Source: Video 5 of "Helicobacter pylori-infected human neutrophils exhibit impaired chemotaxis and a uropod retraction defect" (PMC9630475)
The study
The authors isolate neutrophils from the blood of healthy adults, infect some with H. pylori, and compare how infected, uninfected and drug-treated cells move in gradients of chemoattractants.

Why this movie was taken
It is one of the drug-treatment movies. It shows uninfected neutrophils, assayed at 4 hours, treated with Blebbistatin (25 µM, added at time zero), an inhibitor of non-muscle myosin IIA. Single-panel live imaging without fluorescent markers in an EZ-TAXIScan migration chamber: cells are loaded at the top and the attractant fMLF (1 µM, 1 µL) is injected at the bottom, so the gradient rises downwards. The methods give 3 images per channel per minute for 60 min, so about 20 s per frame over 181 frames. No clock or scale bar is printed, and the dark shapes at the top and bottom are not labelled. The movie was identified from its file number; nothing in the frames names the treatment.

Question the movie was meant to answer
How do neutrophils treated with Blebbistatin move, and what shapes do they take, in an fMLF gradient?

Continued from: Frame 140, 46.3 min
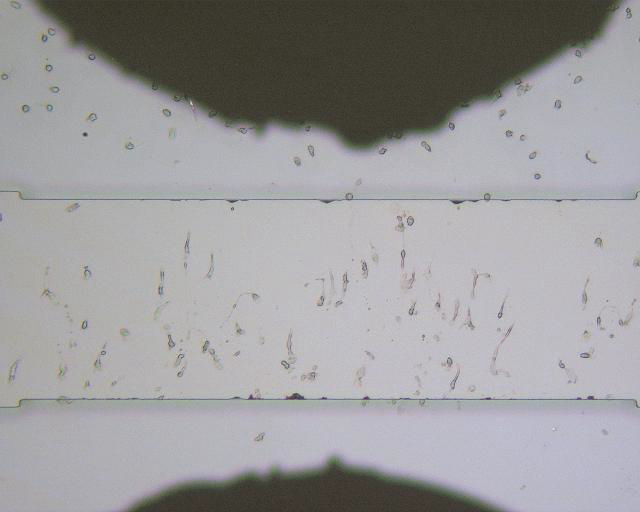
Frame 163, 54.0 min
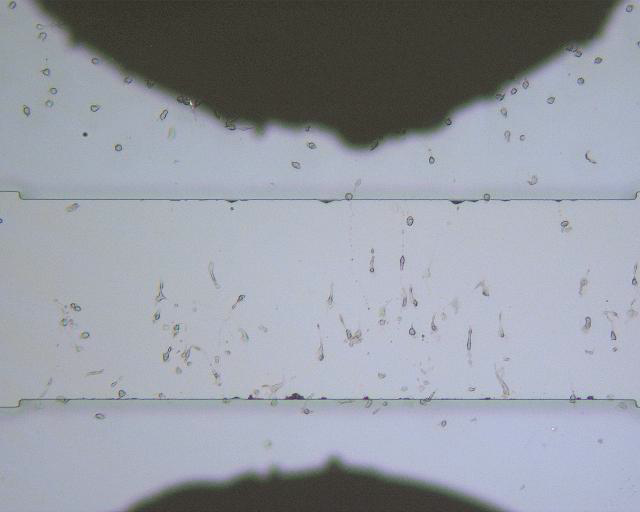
Many neutrophils now bring their rears forward, so Blebbistatin leaves uropod release slow but still workable. The clearest case is the long far-half strand. Its rear draws in to make a shorter cell by 50 min, and its front then reaches the far border and stalls there, still trailing a curved strand. Its sideways foot was not drawn in: by 47 min it is a separate pale body beside the tip, so that competing front either pinched off or was another cell. The hooked cell is compact at about 48 min but drawn out again by 54 min. By contrast, the formerly forked cell in mid-channel straightens into a spindle that creeps toward the source. Competing fronts can therefore be withdrawn, but some end in separation.

The mid-entrance newcomer leaves the round cell behind and appears to catch up with the slow spindle ahead by 49 min; a body then emerges beyond it. If that is the newcomer, its rear was free after all, and tethering varies between cells. Near the spindle, a neighbour remains stretched as two beads.

Another cell crosses the entrance at about 51 min and is about an eighth of the way across by 54 min, while the round cells on the border stay put. More cells now lie beyond the far border, so climbing continues, probably through actin-driven protrusion.

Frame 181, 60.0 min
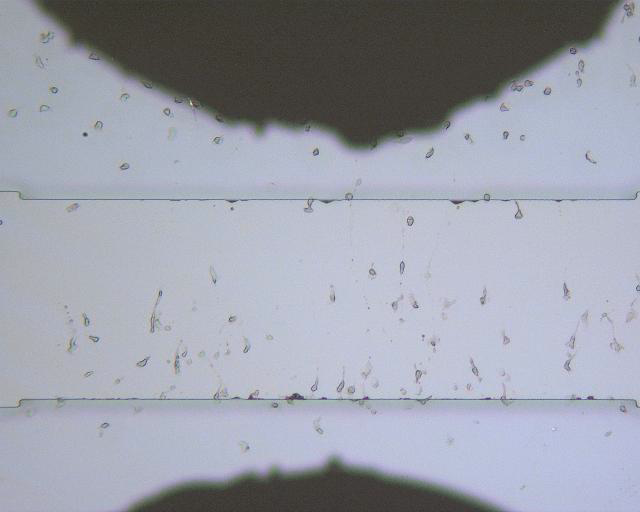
Neutrophils under Blebbistatin end the hour still entering, steering and climbing, with stretching and recovery in the same population. One cell flattens as it approaches the entrance, pushes a rounded front inside by 59 min, and by 60 min spreads it crosswise on a thin stalk that still spans the border. A second, farther along the border, enters in the same minute and is compact and wedge-shaped on a thin tail. Actin again leads while the rear lags.

Rear release is variable rather than absent. The newcomer that entered at about 51 min climbs another third of the channel as a fairly compact cell with only a short tail. The two-bead neighbour of the slow spindle shortens, lengthens obliquely, then gathers near its front bead, favouring one cell. An oblique strand near the far border also compacts after 58 min, whereas a spindle elsewhere becomes a long strand by 60 min.

Blebbistatin therefore seems to uncouple protrusion from retraction without abolishing chemotaxis. Neutrophils in the untreated companion movie cross as compact cells without such strands, which ties the long tails to the drug, though that is one movie against one. Residual contractility, adhesion turnover or elastic recoil could complete release.

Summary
Neutrophils sense fMLF and steer with actin-rich fronts. In other work, myosin IIA contracts the rear and restrains competing fronts. Here, with that motor targeted by Blebbistatin, fronts still climbed while rears lagged. Cells began mostly round in the loading area and elongated or irregular at the entrance (0 min). Most turned toward the source by 2.7 min, and many had drawn out long, beaded tails by 7.7 min. By 16.7 min the foremost fronts were about seven-tenths across, with anchored strands behind them and some rounded tips apparently detached. Broad or forked fronts appeared repeatedly; some gathered back into one, while one leader, compact until about 21.3 min, divided into pieces that both kept climbing. The first cell crossed the far border between 27.3 and 28 min. From about 20 min, and more clearly by 38 min, rear bodies crept forward; one long-stretched cell's body rejoined its front by about 39 min, so retraction was slow rather than absent. Cells kept entering until the end. At 60 min compact, short-tailed cells were common, a few long strands remained, and several cells lay beyond the far border.

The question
The movie answers this well for movement and shape. Treated neutrophils migrate up the fMLF gradient, unevenly and in bursts, and can cross the channel (2.7–7.7, 16.7, 27.3–30.7 and 60 min). Their shapes are long thin tails, beaded strands, crosswise or forked fronts, and rounded or compact bodies (16.7, 44.7 and 46.0 min). A single cell stretching between its front and body at 19.7 min, and regaining its body at 33–39 min, shows that rear release is delayed but possible.

This movie holds no control, but the paper's untreated 4-hour movie does. There, cells stay compact, almost none trails a long tail, and the foremost reach the far border by about 17 min, roughly ten minutes earlier. Early on, the leading fronts nearly keep pace (about two-fifths against half-way at 7.7 min), so much of the delay lies in the rear. Long tails are therefore probably an effect of the drug, though this compares one movie with one. No marker shows myosin, nucleus or membrane, so the cause of each release stays open.

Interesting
Small pale bodies lie in the channel's far half at 44.7 and 60 min, and the leader that divided at 22 min yielded pieces that climbed, one crossing the far border at about 30 min. They could be nucleus-free fragments, or one piece of each pair could hold the nucleus. That pieces keep steering is fairly clear; what they contain is not. DNA and membrane dyes, with tracking from birth, would test this.

Long strands dominate at 16.7 min but are fewer at 60 min. Myosin activity may return, perhaps because light inactivates Blebbistatin or because little stays dissolved: blue light converts it, and it dissolves in aqueous buffer only below about 10 µM (PMC4886532), less than the 25 µM used. Adhesion may also weaken, or later entrants may differ. The shift is fairly clear, its cause is not. A soluble, light-stable derivative, reduced illumination and phospho-myosin staining would help.

A round cell just inside the channel keeps its place from about 2.3 to 60 min, as do two on the border from the start, while neighbours climb past. The untreated movie also has round cells that sit on its entrance border, so the drug need not be the cause. They could be unresponsive neutrophils, another leukocyte type, or dying or trapped cells. Their immobility is clear, their identity unknown. CD16 and FPR1 staining, a viability dye and fMLF-evoked calcium imaging would distinguish these.

